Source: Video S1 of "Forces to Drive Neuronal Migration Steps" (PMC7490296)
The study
The authors review how migrating neurons, which have a cell body and a long leading process tipped by a growth cone, generate the forces that move them, and the methods used to measure these forces.

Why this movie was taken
It illustrates traction force microscopy on one migrating olfactory interneuron (species not stated here; no mutation or drug mentioned). In this method neurons are cultured on polyacrylamide gel coated with an adhesive substrate such as L1-CAM; fluorescent beads in the gel shift when the cell deforms it. Top: DIC image of the cell; yellow arrows give the direction and strength of traction force (4.5 times longer than the bead displacements). Bottom: fluorescence of the same field; green is original bead position, red is displaced position (overlap looks yellow), and cyan rectangles mark bead displacements. One frame every 30 s for 24.5 min; printed clock in min:s. Scale bar 5 µm.

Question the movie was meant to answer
Where under a migrating neuron are traction forces exerted, in which direction and how strongly, and how do they change over time?

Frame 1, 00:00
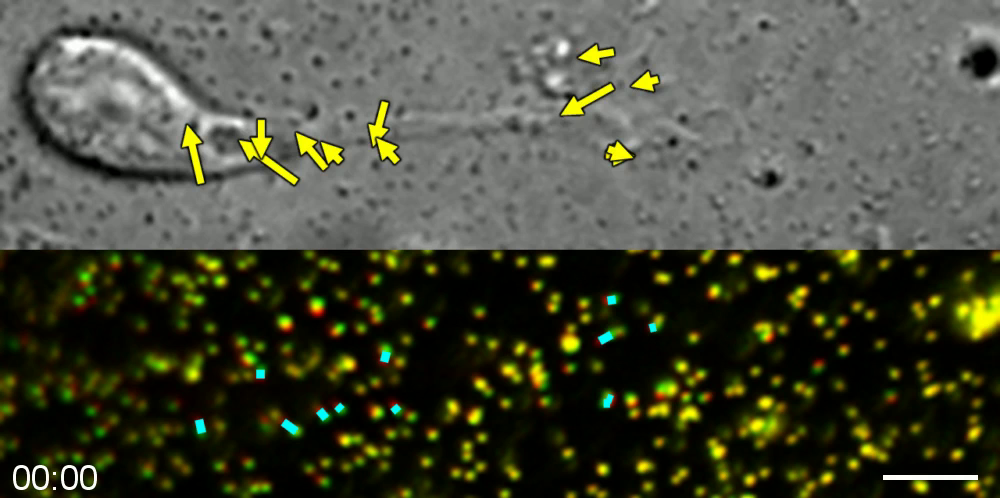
This olfactory interneuron moves in two linked parts: a growth cone explores and pulls at the tip of a thin leading process, and the cell body, mostly filled by the nucleus, follows in steps. In migrating neurons generally, actin polymerizes at the growth cone's edge and flows rearward. Clutch molecules, shootin1b in Minegishi et al., couple that flow to adhesion receptors such as L1-CAM, so the substrate is dragged backward while the cell gains forward pull [PMC11790904]. Actomyosin contraction and microtubule motors are thought to help bring the nucleus forward. Bead displacement in the soft gel reports the force the cell puts on its substrate, so the movie can test when each part pulls.

At the start the cell is extended and already under load. The teardrop-shaped soma, about 10 µm long, tapers into a process reaching a faint, spread growth cone roughly 20 µm ahead. Three of the vectors around the growth cone point back toward the soma, as expected for clutched retrograde flow, though a weaker pair points differently. A second group lies under the soma's front and the proximal process, directed mostly rearward and across the cell's axis, probably reflecting local adhesion and contraction. No vectors are drawn under the soma's rear, yet two beads there are already displaced across the axis by roughly 0.3 and 0.6 µm, so an undrawn site is not necessarily unloaded. One frame cannot show whether the soma is moving or waiting.

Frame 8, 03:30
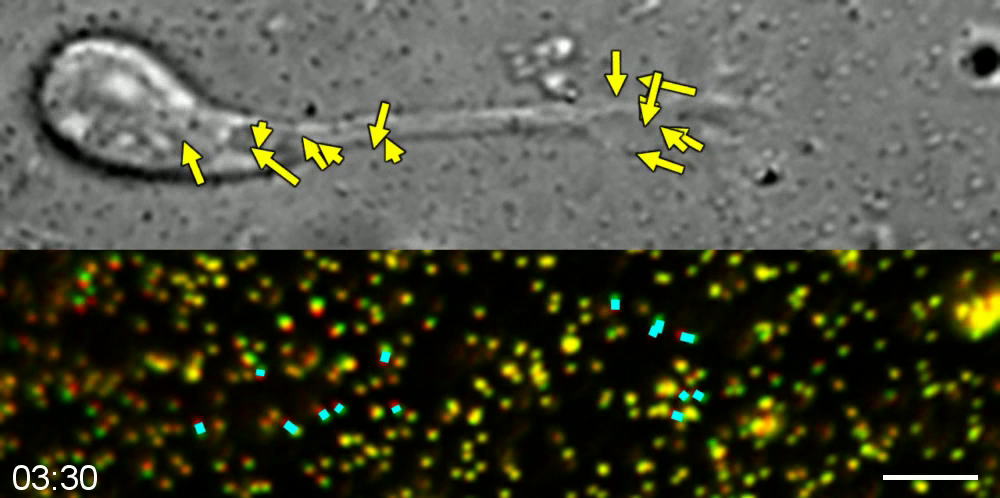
The growth cone is gripping new ground ahead and pulling in a more coordinated way, while the soma's anchorage stays nearly fixed. Early on, a weak lower group of tractions points forward, then swings across the axis and finally rearward. By 02:00 faint growth-cone extensions reach farther ahead and new sites are loaded there, first pointing outward, then back toward the soma by 03:00. Now the lower pull sits about 4 µm farther forward, and the older site beneath it no longer carries a vector. This fits adhesions forming, engaging retrograde flow and releasing, though actin and clutches are not visible here.

The soma's rear advances only about half a micrometre, mostly late, while vectors under its front and the proximal process keep their places and roughly their directions. The leading process looks thicker and better defined, perhaps from cytoplasm entering it or from tension, though focus may contribute. Leading-end traction is thus remodelled within minutes without yet producing a large somal step.

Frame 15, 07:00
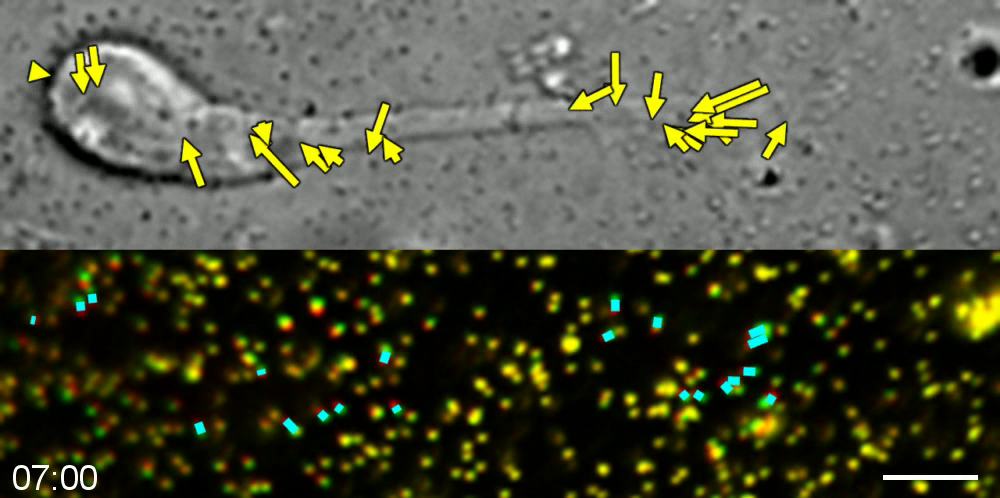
The growth cone keeps testing ground ahead, and by 07:00 it is pulling hard there. Its tractions fan out at 04:30, with two front sites pointing outward. Fewer remain at 05:00, and outward pulls reappear farther ahead at 05:00 and 06:30. At 07:00 two long vectors pull back toward the soma about 3 µm ahead of most of the earlier ones, close to a site that pointed outward at 04:30. The older lower site has lost its vector by 06:00. Probably new adhesions engage retrograde flow as old ones release. One front site still points outward, so loading is uneven; protrusion, local gel strain or tracking noise could explain that.

Tractions under the soma's front and proximal process barely change. Rear vectors are drawn at 04:00 and 05:00, then at 07:00 as two transverse ones and a tiny forward one. The beads under the transverse pair are displaced in between as well, one by about 0.45 µm and the other by nearly the same 0.6 µm as at 00:00, so rear loading is continuous, or partly a standing offset, rather than brief. The forward vector is a new bead shift and could be drag on a trailing adhesion. The rear margin and a bright body just inside it creep forward about half a micrometre, while the soma's centre hardly moves, so the rear is starting to be taken up without a whole-soma step.

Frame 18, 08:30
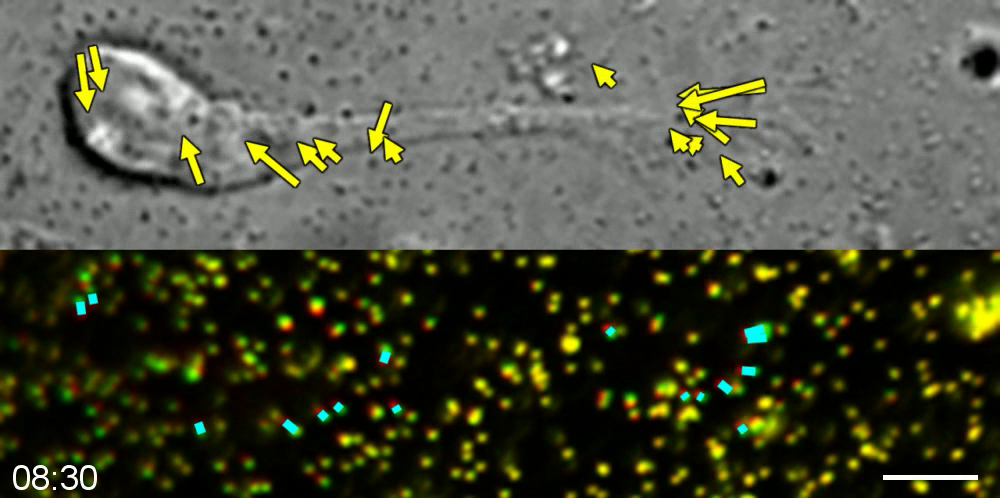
The soma has begun to advance, while the growth cone's pull has become more uniformly rearward. The rear margin moves about 1.2 µm forward, roughly half of it in the last 30 s, and the bright body inside and the soma's centre move about 0.7–0.8 µm, so the soma is translocating rather than merely losing its tail. The tiny forward traction behind it is gone by 07:30, before the faster movement, which fits release of a trailing adhesion, though so weak a vector is poor proof.

At the growth cone the outward vector weakens at 07:30 and then disappears, while the strong rearward pulls persist. Faint extensions reach farther ahead by 08:30, consistent with clutched retrograde flow holding tension as protrusion continues. The distal shaft is also visible farther forward, perhaps through consolidation or focus.

Under the soma, the rear and front side vectors still point inward from opposite flanks, one rear vector longer, suggesting contraction across the body. Growth-cone tension probably helps draw the soma forward, but timing alone cannot separate it from actomyosin pushing at the rear.

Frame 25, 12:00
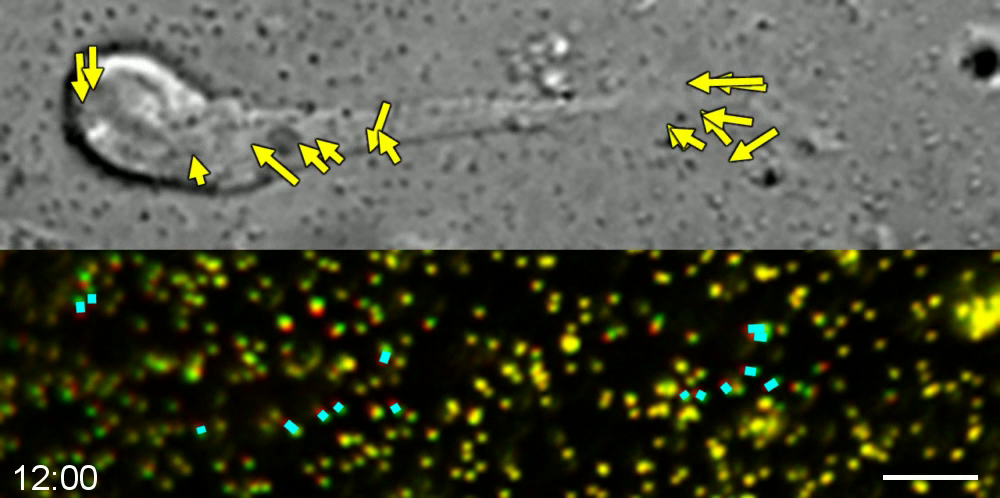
The soma has paused after its short advance while the growth cone holds its grip and keeps testing ground ahead. The rear margin gains only about 0.2 µm in 3.5 min, and the bright body inside stays put, so sustained leading-end pull alone is not enough to produce continuous somal movement.

The strongest growth-cone tractions keep pointing rearward throughout. Sites farther ahead come and go from 09:00, some pointing outward or sideways. By 12:00 those are gone, but one lower-front site, loaded from 11:00, pulls harder toward the soma by 11:30 and persists. This fits many short-lived contacts and a few that mature and engage retrograde flow.

Under the soma, the front flank's traction falls by about a quarter by 09:30 and to just over half by 12:00, while rear and proximal-process vectors largely persist. Contraction or adhesion there is probably relaxing gradually. A round, dark body, perhaps a vacuole or large organelle, becomes clear in the proximal process from 10:00, suggesting contents may move ahead of the soma, although focus also changes.

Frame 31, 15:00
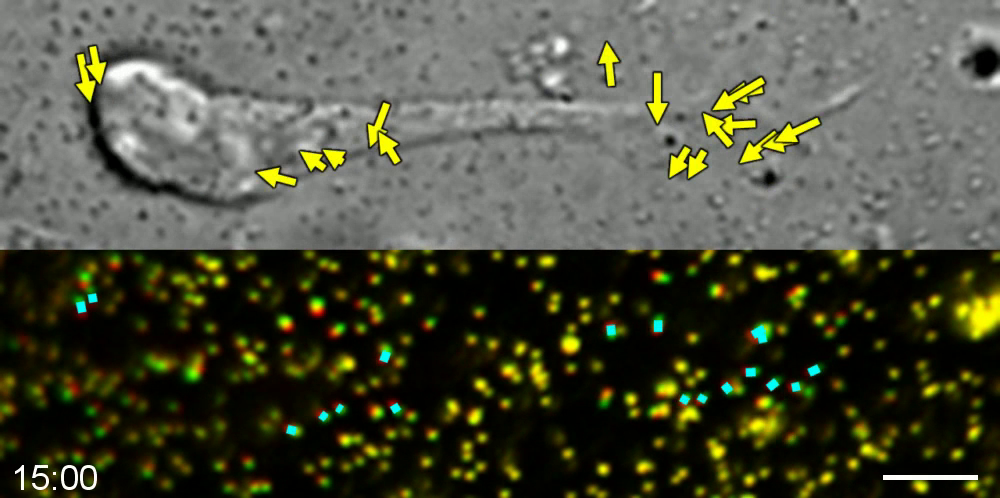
The soma makes its clearest step so far as its rear loads up and its front-flank grip lets go. The rear margin barely moves until 14:00, gains about 0.3 µm by 14:30, then about 0.8 µm in 30 s, with the internal bright body travelling at least as far, so soma contents move too. From 13:00 the rear-flank tractions tilt from transverse toward forward, and at 14:30, as the step begins, one lengthens and another appears. By 15:00 they have shortened and the margin has moved past their bases. Probably, rising tension strained trailing contacts that then partly gave way; myosin is not visible.

The weakening site under the soma's front flank is no longer drawn from 12:30, but its bead stays pulled inward by about 0.3 µm until 14:30 and returns to rest at 15:00, so that grip is lost during the step itself. The larger traction just ahead of it stays strong until 14:30, then shortens and turns more rearward.

At the growth cone, an outward pull far ahead from 13:00 to 14:00 is gone at 14:30. The longest rearward vector has meanwhile shrunk to its shortest since 07:00, although by 15:00 more sites, some farther forward, pull rearward. Leading-end pull therefore grows with the step rather than clearly before it, leaving rear contraction and front-flank release as likely triggers; in this cell type, leading-process stretch activates myosin at the soma's rear [PMC11790904]. The dark body has become indistinct, perhaps through focus, so forward transport remains unproven.

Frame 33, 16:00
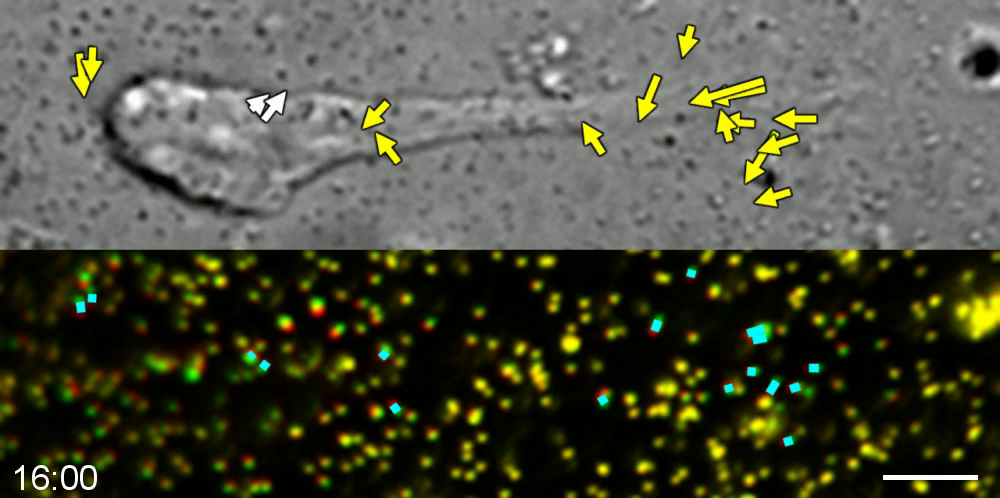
The soma is still stepping forward and is reshaping as it goes, while the growth cone's pull becomes stronger and better aligned with the axis. The rear margin advances about 0.3 µm, then 0.7 µm. The upper rear flank draws inward as the lower front flank bulges, and internal features shift forward, so contents are probably being squeezed or drawn toward the process.

The three rearward tractions under the lower front flank are gone by 15:30, consistent with local release that could ease the advance. At 16:00 two short vectors, drawn in a style the legend does not explain, appear under the opposite front flank, one pointing forward and outward. A bead there was pulled inward until 14:00 and lay near rest at 15:30, so this flank has changed from pulling in to pressing out.

The rear tractions persist although the visible margin has left them behind, so the partial yielding I suggested earlier was not full release. A thin trailing attachment or strain spreading through the gel could maintain them; one of these beads was offset by about 0.6 µm before any vector was drawn there, so part may be a standing offset rather than present pull.

At the growth cone, the longest rearward vector grows by about a third and a new lower site holds through 16:00, supporting leading-end assistance.

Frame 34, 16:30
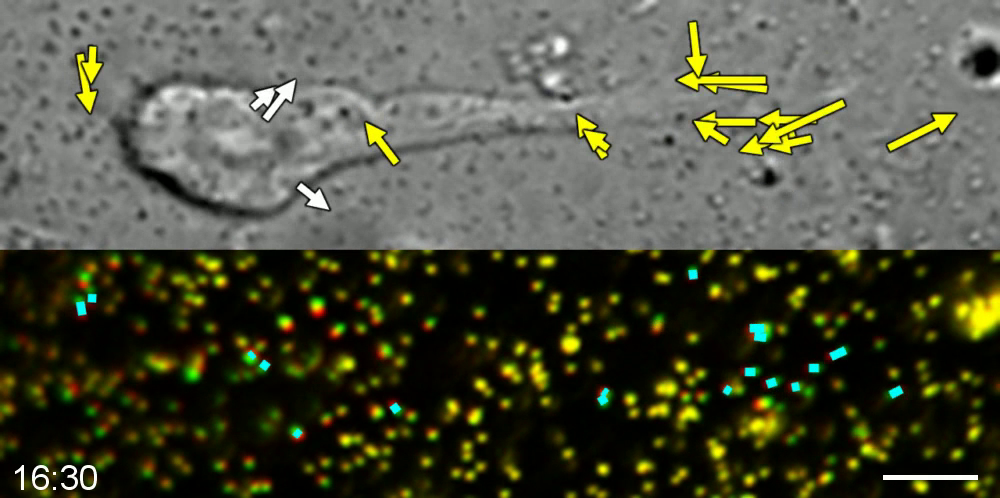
The soma keeps translocating while tension rises toward the leading end. Its rear margin gains about another 0.8 µm in 30 s and internal features shift forward with it, so the body is still moving, not only its edge. Under the front of the soma, the paired vectors now both point forward and outward, and a similar one appears on the opposite flank. The advancing soma is probably dragging or pressing the substrate forward as it widens there, which would partly balance the growth cone's rearward pull.

At the growth cone, most pulls now align rearward, and a new long one acts about 1.5 µm ahead of the previous front site, while the lower-front site is lost. Farther ahead, one strong vector points outward, possibly from protrusion, gel strain or bead mismatching.

One rear vector lengthens although the margin has moved on. A small spur at the rear edge modestly favours a trailing attachment, but distant gel strain remains possible.

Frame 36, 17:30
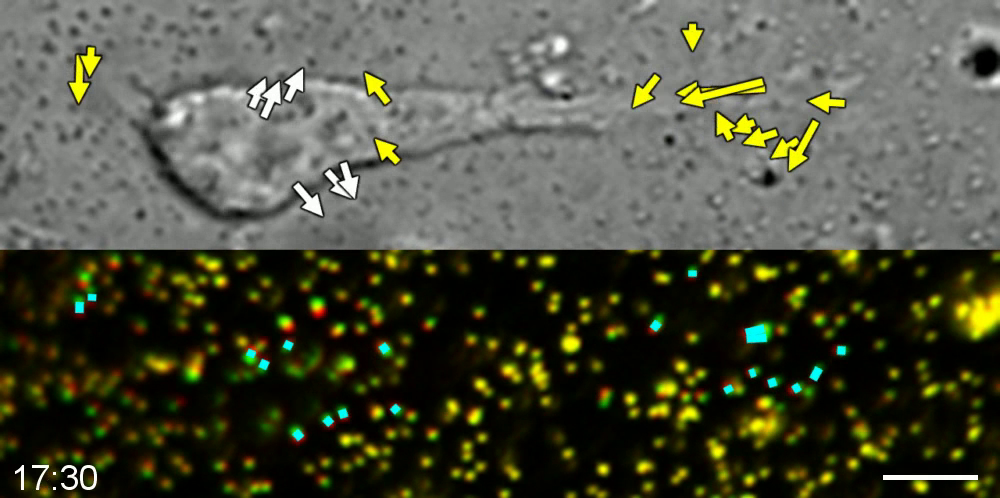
The soma is now reshaping more than it is translocating: its rear tapers while its front spreads into the proximal process. The rear margin advances roughly another micrometre, mostly in the first 30 s, yet internal features and the lower flank's bulge move less than 0.2 µm, so the rear is probably being pulled in and its contents redistributed.

Outward tractions multiply to three on each front flank by 17:00 and hold, turning more sideways on the upper flank. The three lower beads are the same ones that were pulled inward until 15:00, so that flank has reversed from gripping to pressing out. My forward-drag reading was therefore too strong; lateral spreading or pressure from the widening soma fits better. The lower inward pull at the neck shortens and the mid-process pair disappears by 17:30, when the upper neck, which pulled inward until 16:00, also points outward, so widening has reached the process base.

A thin strand now extends from the rear roughly toward the persistent rear vectors. It could be a trailing attachment, but those vectors point across the axis, not along the strand toward the advanced soma, so it is weak evidence of a loaded tether.

The growth cone keeps its strongest rearward pull, but many front tractions shorten and the far outward one is gone, so its loading has partly eased.

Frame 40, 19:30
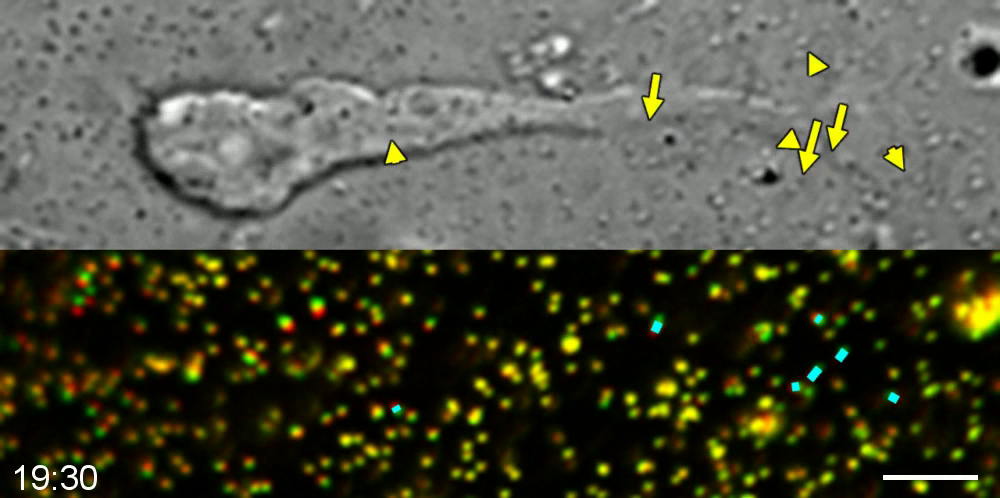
The neuron has unloaded its growth cone and relaxed around the soma, whose rear has slipped back and rounded up. The rear edges forward slightly more by 18:00. Outward tractions under the upper front flank fall off or turn by 18:30, and by 19:00 all front-flank vectors are gone, leaving a shrinking pull at the neck; the lower flank's beads lie near rest, while the upper flank keeps a small outward shift of about 0.2 µm. As they go, the rear margin blunts and slips back about 0.8 µm while the interior and front bulge hardly move, fitting relaxed contraction of the rear cortex rather than the whole soma sliding back.

The rear vectors also stop being drawn at 19:00, but their two beads remain displaced across the axis by about 0.5–0.6 µm, just as at 18:30, and the thin strand is still there. No rear release is therefore shown. A displacement that ignores the soma's movement looks more like adhesion or gel deformation left behind, or a standing offset, than pull through a live tether.

The growth cone unloads later. It engages new sites ahead and to the sides at 18:00 and keeps strong rearward pulls through 19:00. By 19:30 its long axial vectors are gone, and the largest remaining point mostly across the axis, probably reflecting lost clutch engagement or adhesion turnover.

A swelling with a dark body stands out ahead of the soma, and the thin distal shaft becomes clearer, perhaps from filling and consolidation or from focus.

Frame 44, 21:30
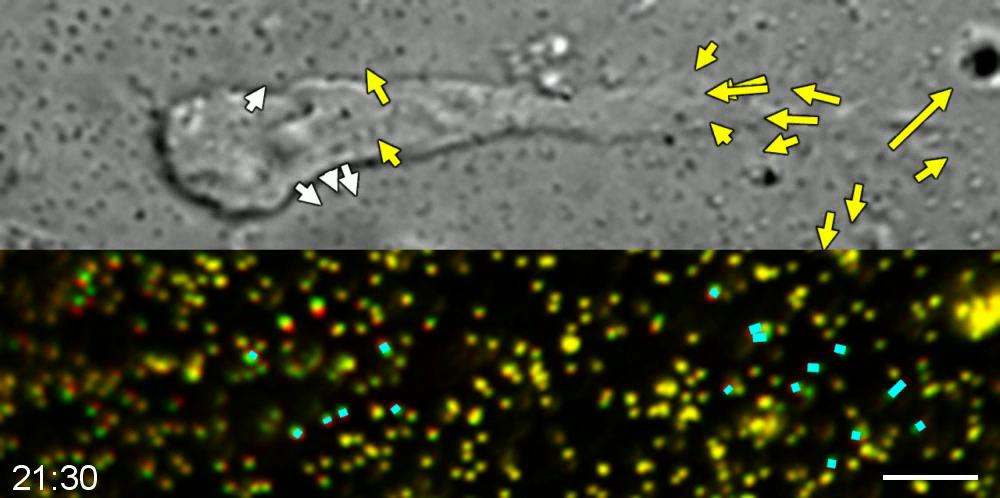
The neuron re-engages its grip at the growth cone and, about a minute later, the soma's rear is drawn in again. By 20:00 several cross-axis pulls have swung obliquely rearward, and by 20:30 most point back toward the soma, probably as adhesions couple again to retrograde flow. The rear margin stays still until 20:30, then advances about 1 µm by 21:30. Leading-end pull precedes this step, so it is a plausible contributor. No rear traction is drawn, but the two rear beads stay displaced by the same 0.5–0.6 µm throughout; they neither show fresh rear pulling nor rule out contraction within the soma.

Outward tractions return under both front flanks only at 21:30, after advance begins, and the upper neck points outward again, while the lower flank's bulge hardly moves and the proximal process looks broader. The soma is probably squeezing contents forward and pressing sideways as it widens.

Ahead of the rearward set, a strong outward pull appears at 20:30 and rotates, and more outward and sideways sites join by 21:30, perhaps reflecting protrusion or gel strain.

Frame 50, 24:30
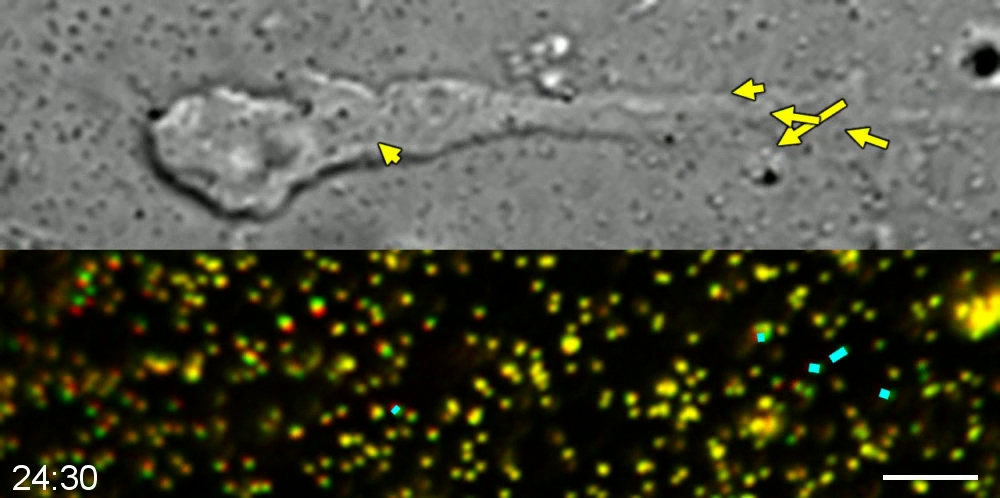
The neuron lets go around the soma while its growth cone keeps a smaller, more advanced grip. The soma is briefly held at 22:00, with outward flank tractions still present, but by 22:30 those are gone and the rear margin has slipped back about 0.9 µm, cancelling most of the last step while the interior and bulge hardly move. It then recovers only part of that. The same pairing occurred at 19:00, so outward pressing probably belongs to a tensed, squeezed soma that recoils as tension falls. The soma ends rounder, with the swelling ahead set off by a notch, and a small neck pull remains. The upper flank keeps a slight outward shift, and the two rear beads keep their 0.5–0.6 µm offset through the recoil, so unloading is incomplete in front and the rear offset no longer follows the cell.

At the growth cone, the hindmost rearward pulls vanish by 22:30 as loading concentrates roughly 2–3 µm farther forward. Faint extensions reach beyond, and outward sites flicker there until 24:00. At 24:30 the four remaining vectors point rearward, one on older ground. Leading-end pull thus outlasts somal advance. It may assist steps, but contraction and release around the soma probably also matter.

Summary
The neuron advances its growth cone and soma semi-independently. The growth cone repeatedly gripped new ground and pulled rearward on it, probably through clutched actin flow, which is not visible here. Its loaded zone moved forward roughly 10 µm while the leading process thickened.

The soma's rear moved about 6–7 µm net, in bouts. It advanced about 1.2 µm from 07:00 to 08:30, then paused to 14:00 although leading-end pull persisted. Its main advance ran from 14:30 to 17:30: rear loading rose as it began, inward grip under the front flanks was lost between 15:00 and 15:30, and the same flanks began pressing outward from 16:00. By 19:00 the flanks had largely unloaded and the rear had recoiled about 0.8 µm. It was drawn in again at 20:30–21:30, after the growth cone re-engaged, then slipped back about as far, so almost no net advance followed 17:30. At 24:30 the growth cone still pulled.

Leading-end tension probably assists the steps, but it did not clearly rise before the largest one. Contraction and changing grip around the soma probably help set the timing. In this cell type, leading-process stretch activates myosin at the soma's rear [PMC11790904]. The movie shows correlation, not cause.

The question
Partly answered. Where and in which direction are fairly clear. The growth cone exerts the largest tractions, mainly toward the soma (08:30, 16:00), alongside shifting outward or sideways ones. The soma and proximal process pull inward or obliquely rearward early (00:00, 08:30), but the soma's front flanks press outward during the main step (17:30). By 24:30 only a small neck pull and four growth-cone vectors remain drawn.

Strength is only relative. The longest vectors imply bead shifts near 1 µm, but without gel stiffness or calculated stress they give no force. Drawn vectors also understate loading: two rear beads are displaced from 00:00 to 24:30 but carry vectors mainly from 07:00 to 18:30, and flank beads keep shifts too small to be drawn. Missing vectors are therefore not proof of release, and one cell cannot establish a general sequence.

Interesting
The soma's front flanks reverse sign. Beads pulled inward before the main step are pushed outward during it, on both flanks. The outward vectors return at 21:30 and vanish at both recoils, when the rear edge slips back but the interior hardly moves. A contracting rear may squeeze contents forward and widen the front. I am moderately confident of the timing, less of the mechanism. Imaging myosin and the nucleus with three-dimensional traction, then inhibiting myosin locally, would test it.

A swelling forms ahead of the soma, clearest from 19:30 and set off by a notch at 24:30. In cortical interneurons a swelling extends into the leading process before the cell body moves into it [PMC7642122], so the cell may be preparing another step. I have low to moderate confidence, because focus varies and no later step was recorded. Centrosome, Golgi and nuclear labels with longer recording would test this.

The rear beads stay displaced about 0.5–0.6 µm after the margin has moved about 3 µm past them, across the axis and unmoved by the later step and recoil. One had almost this offset at 00:00. Adhesion or gel deformation left behind, or a standing offset in the reference image, fits better than a loaded tether, despite the thin strand at the rear. Membrane and adhesion labelling, tether cutting and a cell-free reference image would distinguish these.

